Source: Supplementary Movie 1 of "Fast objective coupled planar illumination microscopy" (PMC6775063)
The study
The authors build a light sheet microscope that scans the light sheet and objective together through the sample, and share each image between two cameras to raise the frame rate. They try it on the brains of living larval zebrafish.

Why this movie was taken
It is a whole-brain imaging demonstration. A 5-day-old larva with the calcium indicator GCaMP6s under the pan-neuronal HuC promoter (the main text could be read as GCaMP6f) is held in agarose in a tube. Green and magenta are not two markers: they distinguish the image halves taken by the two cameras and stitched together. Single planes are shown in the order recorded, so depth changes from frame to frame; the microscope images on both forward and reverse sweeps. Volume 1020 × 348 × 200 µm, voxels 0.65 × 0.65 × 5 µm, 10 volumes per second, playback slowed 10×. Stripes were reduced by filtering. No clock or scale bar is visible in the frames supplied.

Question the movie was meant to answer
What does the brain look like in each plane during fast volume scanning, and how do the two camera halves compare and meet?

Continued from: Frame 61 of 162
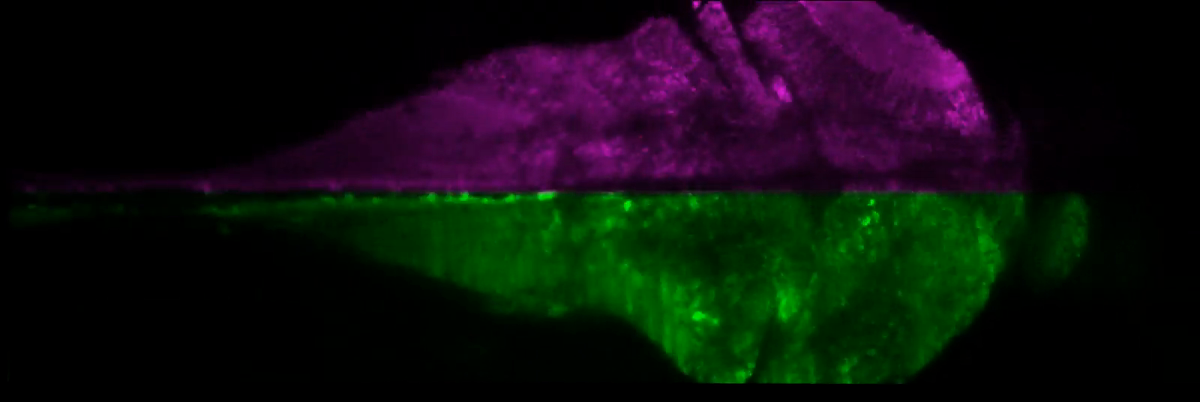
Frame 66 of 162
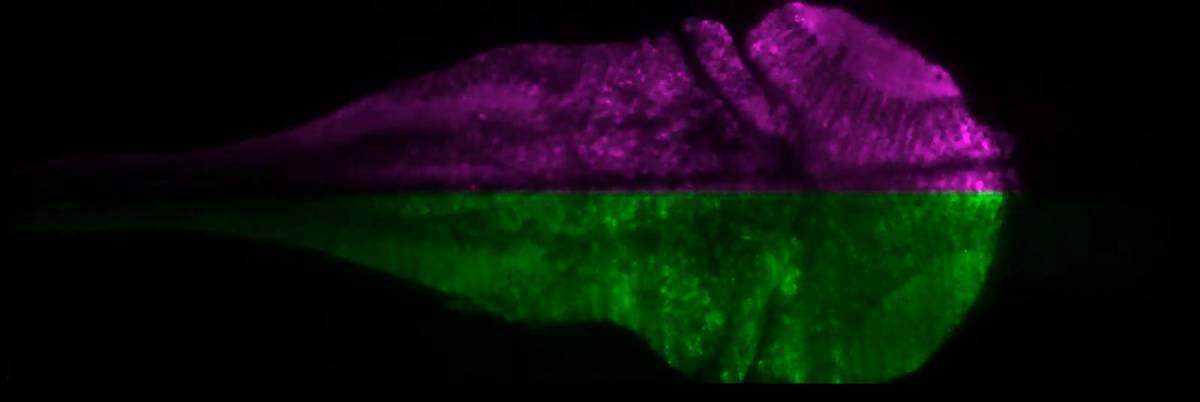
The larva's neurons have had only about 12.5 ms, so these are still depth changes: the section climbs roughly 25 µm, out of the brain's core into the tectal roof. In the later-appearing tectum, the diencephalic lobe gives way to grainy cells, the rostromedial cluster grows, and the radial palisade spreads along the neuropil's inner border. This reverses the dimming seen about 0.1 s earlier on the descent, supporting depth rather than activity. Opposite, a smooth lateral wedge of neuropil emerges, while the paramedian cluster vanishes within three planes, too fast for GCaMP6s decay.

Rostrally, the midline cleft sharpens, and the bright cells beyond it continue across the camera seam. The seam therefore cuts through one hemisphere's tissue there, rather than separating the hemispheres.

The presumed habenular mass fades. The cord's midline spots disappear as faint lateral bands return, fitting cells confined to a few planes. In the hindbrain, a smooth longitudinal stripe, probably a fibre tract or neuropil, stands out again from the grainy cells.

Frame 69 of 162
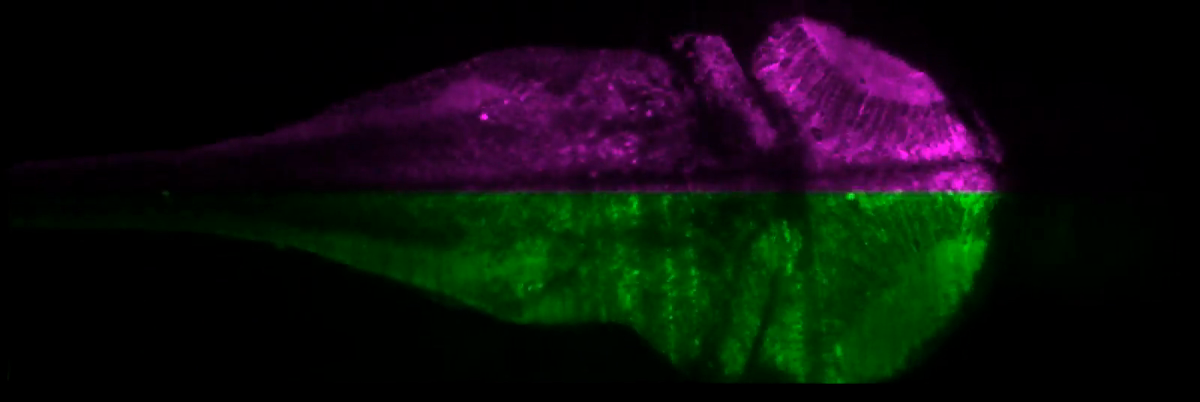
The larva's neurons have had only about 7.5 ms, so the section is still climbing, by some 15 µm, into the tectal roof. In the later-appearing lobe, the radial palisade sharpens as bright somata condense along its medial and rostral margins and the smooth neuropil narrows. Opposite, fine radial lines emerge rostromedially and point toward a neuropil wedge that now has a clearer border, so both lobes again suggest neurites linking periventricular cells to their input layer.

In the hindbrain, a spot barely visible at first brightens within one 2.5 ms step and stays in place over three planes. This is probably the strongly expressing cell that vanished as abruptly on the descent, about 0.13 s ago. Its return favours a fixed cell over a brief spike, although a slow calcium signal could outlast that gap.

The cerebellar band separates further from the hindbrain, and faint strands outside the rostral tectum are perhaps sensory axons in skin. The straight beaded rows across the opposite hindbrain are probably illumination stripes over cells.

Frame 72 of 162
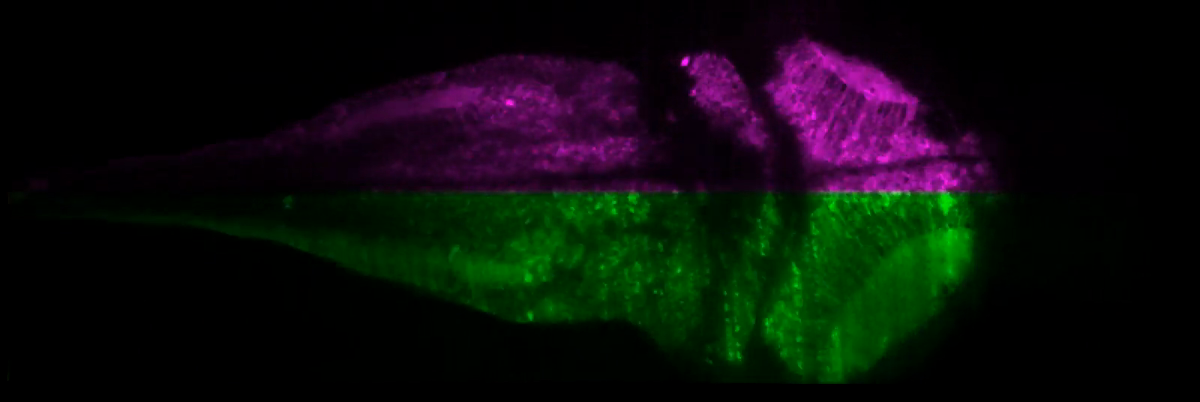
The larva's neurons have had only about 7.5 ms, so the section is still climbing, by some 15 µm, out through the curved tectal roof. In the later-appearing lobe, the smooth neuropil narrows and retreats rostrolaterally, while radial lines still run from the periventricular cells to its edge. The opposite neuropil gains a sharp inner border with fine lines meeting it, a lag that fits tilt.

That opposite neuropil is also about 4-9% brighter than in the same planes 0.15 s earlier on the descent. The medial cell layer beside it, lit through the same strip of light sheet, and the hindbrain have not brightened. This is probably a small calcium rise in the retinal input layer, although a slight depth offset between downward and upward sweeps could add to it.

An intense round spot flashes in the later-appearing tectum for one plane, at the same place and depth and equally bright as on the descent, so it is a fixed small cell or particle, not a spike. The bright hindbrain spot fades within one step, and another about 20 µm rostral then persists and brightens. These are probably two neighbouring cells. The cerebellar band stands apart from the hindbrain across a wide dark gap, perhaps ventricle, and the cord fades as the plane exits dorsally.

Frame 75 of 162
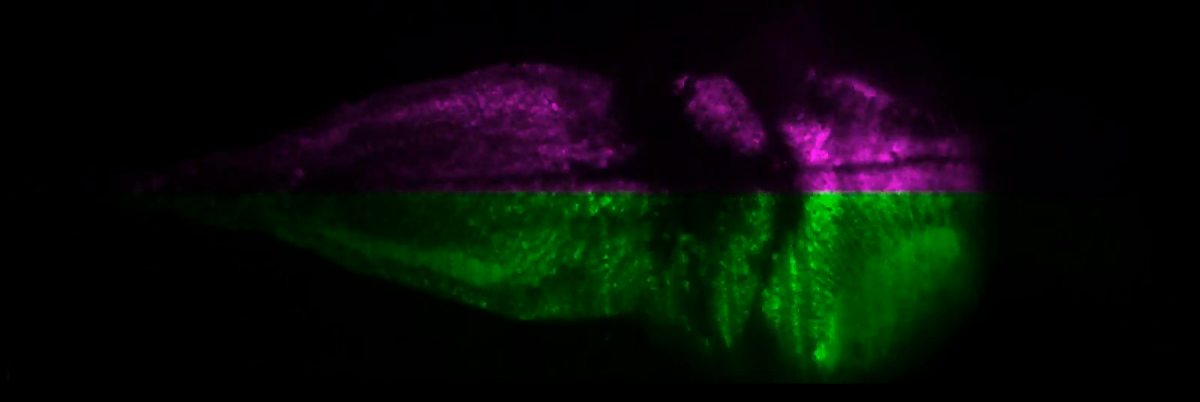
The larva's neurons have had only about 7.5 ms, so the section is still climbing, by some 15 µm, out through the tectal roof. The later-appearing lobe loses its lateral tissue step by step: the neuropil thins to a short sliver, joined to the medial cells only by a few faint radial lines, while caudomedial somata stay bright. This replays in reverse how the lobe filled in about 0.16 s earlier, so its domed shape and the tilt explain the loss better than falling calcium.

Opposite, grainy cells condense along the caudal tectal margin as the radial lines and neuropil turn hazy. These are probably periventricular neurons entering the plane, but the bright zone crosses the seam along the likely illumination direction, so uneven light may add to it. Plane for plane, this neuropil remains about 5-7% brighter than on the descent, continuing its probable small calcium rise.

The cord and hindbrain tip recede rostrally. The later-appearing hindbrain's smooth stripe gives way to grainy tissue, suggesting somata overlying a tract or neuropil. The rostral hindbrain spot stays bright for one more plane, then drops within a single 2.5 ms step nearly to the level of its neighbours, as when the plane leaves a cell.

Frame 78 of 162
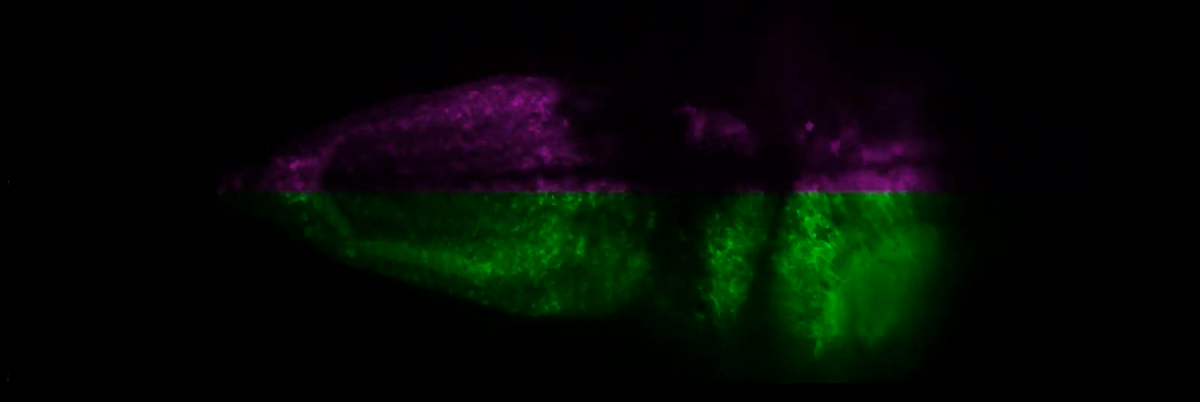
The larva's neurons have had only about 7.5 ms, so the section is still climbing, by some 15 µm, out through the dorsal brain. The later-appearing tectum shrinks from its lateral side to a strip along the midline cleft, with one small isolated spot left, while its cerebellar band thins to a remnant. This returns to the partial lobe seen about 0.18 s earlier on the descent, again favouring tilted anatomy over falling calcium.

In the opposite tectum, rows of cells merge into a broad periventricular layer whose bright mesh surrounds dark holes several micrometres wide. The straight dark line that had separated those rows fades with depth, so it was probably a light-sheet shadow and the cell layer is continuous. The holes fit nuclei excluding GCaMP, supporting that earlier suggestion, although HuC-negative cells could also leave gaps.

A bright spot at the cerebellar band's lateral end persists, then vanishes within one 2.5 ms step, so it is probably a sectioned cell. As the cord leaves, bright cells gather at the hindbrain's caudal tip and thin rims diverge around a dimmer core, perhaps the caudal margin of the fourth ventricle.

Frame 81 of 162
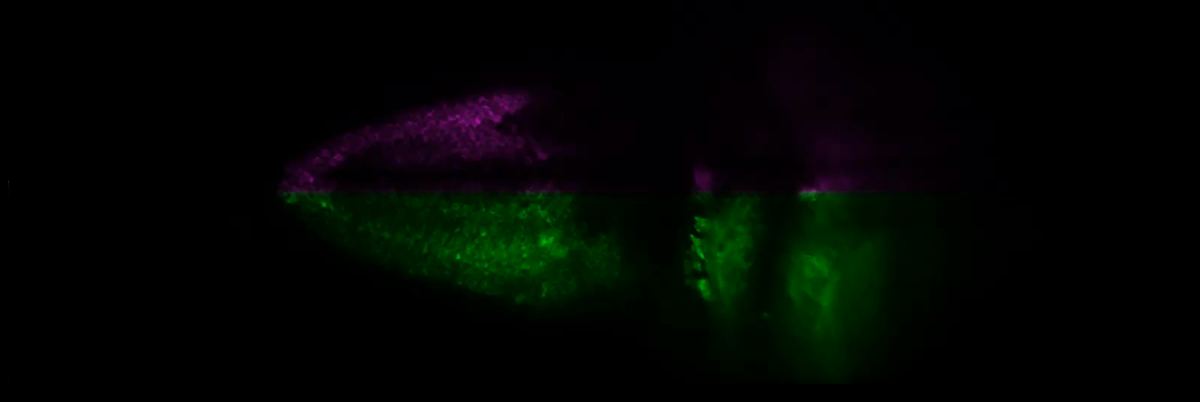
The larva's neurons have had only about 7.5 ms, so the section is still climbing, by some 15 µm, and now leaves the top of the tectum. The later-appearing lobe shrinks to a small patch at the midline, and its isolated spot is gone within two planes. The cerebellar remnant on that side withdraws from lateral to medial, as expected of a domed, tilted surface.

Opposite, the crisp periventricular mesh blurs and dims, leaving haze around a ring-like outline about 40 µm across. The haze is probably out-of-focus light from tissue just below, so its smoothness should not be read as neuropil. The cerebellum stays sharper, and a chain of bright cells emerges along its caudal edge.

The hindbrain's smooth stripe gives way to grainy cells, supporting somata overlying a tract or neuropil. The layout now resembles frame 2, about 0.2 s earlier: a hindbrain wedge, a narrow band and a hazy rostral patch. This favours stable anatomy but does not exclude modest activity in single cells.

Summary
The larva's neurons carry GCaMP6s, which brightens when firing lets calcium in but also glows faintly at rest. The movie spans about 0.4 s: four sweeps of 40 planes, alternately down and up. The notes follow the first pair (frames 2 to 81); frames 82 to 161 repeat it. Between neighbouring frames, depth explains the obvious changes.

The section began in the dorsal hindbrain, probable cerebellum and tectal roof (frame 2), then crossed the tectum and rostral cord (frame 20). It passed through the brain's core into probable telencephalon and olfactory tissue, with lateral line ganglia beside the hindbrain. It reversed at about 0.1 s and regained the starting view by frame 81. The halves entered and left at different times because the brain was tilted.

Matched planes reveal a slower change. The tectal neuropil on both sides brightens from sweep to sweep, by about 12-15% on average and 22% at most over 0.3 s. The neighbouring cell layer, hindbrain and telencephalon stay within 1% or so on average between the first and last sweeps. This is probably rising calcium in the retinal input layer.

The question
The movie answers the first part clearly. Each plane resolves brain territories and many cell-sized structures: hindbrain and tectum (frames 20 and 66), then forebrain and ganglia (frame 46). Dorsal planes are hazier. Stripes remain, and near the deepest planes a probable eye shadow hides tissue behind the telencephalon (frame 41).

It answers the camera comparison partly. The halves blend over roughly 7 µm, and tissue matches across the seam about as well as across an equal distance within one half. The earlier-appearing half is typically about 18% brighter there, but the midline cleft lies on the other side (frame 66). With different, tilted tissue under uneven light, camera performance cannot be separated from anatomy and illumination.

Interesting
1. The rise in tectal neuropil is bilateral and includes paired spots near the probable optic tract (10-18%, frame 36 against 127). Visible excitation light is known to interfere with visual stimulation in such larvae (PMC3620503), so the fish may be seeing the laser. I am confident of the brightening, less of its cause. Eyeless larvae or infrared two-photon excitation would test it.

2. A few single cells also change. One at the rostral midbrain's lateral edge brightens by about 65-70%, while one near the diencephalic midline loses most of its excess brightness (frames 36, 47, 116, 127). These fit calcium transients, though two sweep pairs give only four samples. In contrast, a bright hindbrain spot returns equally bright in the same planes on all four sweeps (frames 15, 68, 95, 148), so it is probably a strongly expressing cell. A calcium-insensitive reference in longer recordings would separate the two.

3. Compact paired masses lie beside the hindbrain (frame 46), and on each side a thin strand leads to one in neighbouring planes. They are very likely posterior lateral line ganglia and nerves, so this view might capture sensory input alongside brain responses. A lateral-line marker, then water-jet stimulation, would test this.

